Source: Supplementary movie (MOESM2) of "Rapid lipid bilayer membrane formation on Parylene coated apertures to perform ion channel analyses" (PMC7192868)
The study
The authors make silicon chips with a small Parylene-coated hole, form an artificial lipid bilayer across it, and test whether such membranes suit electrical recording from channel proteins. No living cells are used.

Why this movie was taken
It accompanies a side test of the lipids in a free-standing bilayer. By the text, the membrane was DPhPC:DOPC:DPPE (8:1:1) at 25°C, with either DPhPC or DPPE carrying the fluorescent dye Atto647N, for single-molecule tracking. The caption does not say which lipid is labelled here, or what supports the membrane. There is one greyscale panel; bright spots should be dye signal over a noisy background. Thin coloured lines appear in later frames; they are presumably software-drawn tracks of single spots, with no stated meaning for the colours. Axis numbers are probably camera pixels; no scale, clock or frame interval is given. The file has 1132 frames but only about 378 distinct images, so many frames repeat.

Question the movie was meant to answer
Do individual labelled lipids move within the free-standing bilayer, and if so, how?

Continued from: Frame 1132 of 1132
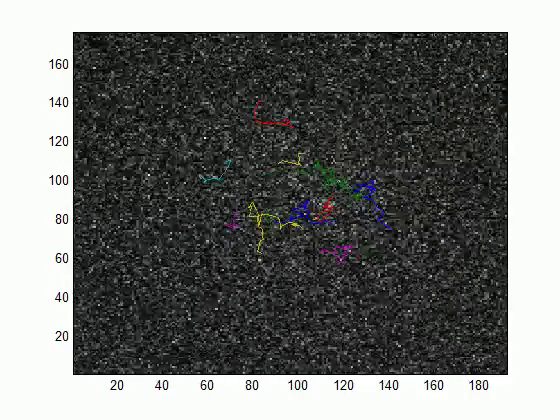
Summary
The system is an artificial lipid bilayer in which sparse Atto647N-labelled lipids report motion that is otherwise unseen. In a fluid leaflet, thermal collisions make each lipid exchange places with its neighbours and wander in the plane. With no clock, times are frame numbers. One candidate spot shows at frame 1, and a reversing, self-crossing path is drawn by frame 58 while fainter lipids take other courses. By frames 109–124 several lipids move separately. The fifth leaves a small patch by 205, and the sixth to eighth make longer excursions by 253. The ninth draws a path over 40 axis units wide by 409. Tracking then stops until the tenth lipid (613–640), but dim lipids can still be followed wandering throughout (409–613), and again between the later tracked ones: the eleventh (by 772), twelfth (by 922) and thirteenth (by 952). The membrane is nearly dark from soon after 1057 to 1132. Many bright spots vanish abruptly, probably by bleaching or blinking, and others fade as if leaving focus, so quiet stretches report weak or lost fluorescence rather than halted lipids.

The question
Largely answered. Individual labelled lipids do move, and they move as independent random walkers. Drawn paths show motion at frames 58, 109–124, 205, 253, 409, 640, 922 and 952, and untracked spots show it between them. Lipids seen at once often head in different directions (58, 124, 253, 922). For the brighter spots the mean squared displacement grows almost in proportion to time, by about 22 squared axis units per image examined. Successive steps are nearly uncorrelated, and concurrent lipids do not step together. No immobile lipid is evident. In other work, Atto647N-labelled DPPE in a free-standing bilayer of different composition moved as one freely diffusing population at about 12 µm²/s, whereas on glass about a quarter was nearly immobile [PMC5449052]. The behaviour here resembles the former, but the movie itself has no scale or frame interval, so it gives no diffusion coefficient. It cannot show that the membrane is free-standing, or which lipid is labelled. Some links may swap molecules, and brief trapping or weak drift remains possible.

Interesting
First, a few lipids stay unusually close to one place for several images (672–697, 785–797). Mobility could vary locally, perhaps through composition differences or brief contacts, but a couple of such stretches are expected by chance among some forty followed walks. Confidence is low. Longer tracks, compared with simulated random walks and a DPPE-free membrane, would test it.

Second, bright spots often switch on and off abruptly inside the field (43–47, 185–187, 243–251, 355). Two go dark and relight a few units away, as a blinking dye would. Fast steps through focus could mimic this; confidence is moderate. Intensity traces from immobilised dye-lipids, varied laser power and an antiblinking buffer would separate these.

Third, some spots are broad, fade or recover (286–325, 952–1051), and drawn paths lie around the middle of the field. The membrane may bow or fluctuate out of focus, or illumination may fall off; motion blur and small aggregates are alternatives, though recovery of brightness speaks against aggregates bleaching in steps. Confidence is low to moderate. Focus stacks, an illumination map, shorter exposures and bleaching-step counts would distinguish them.

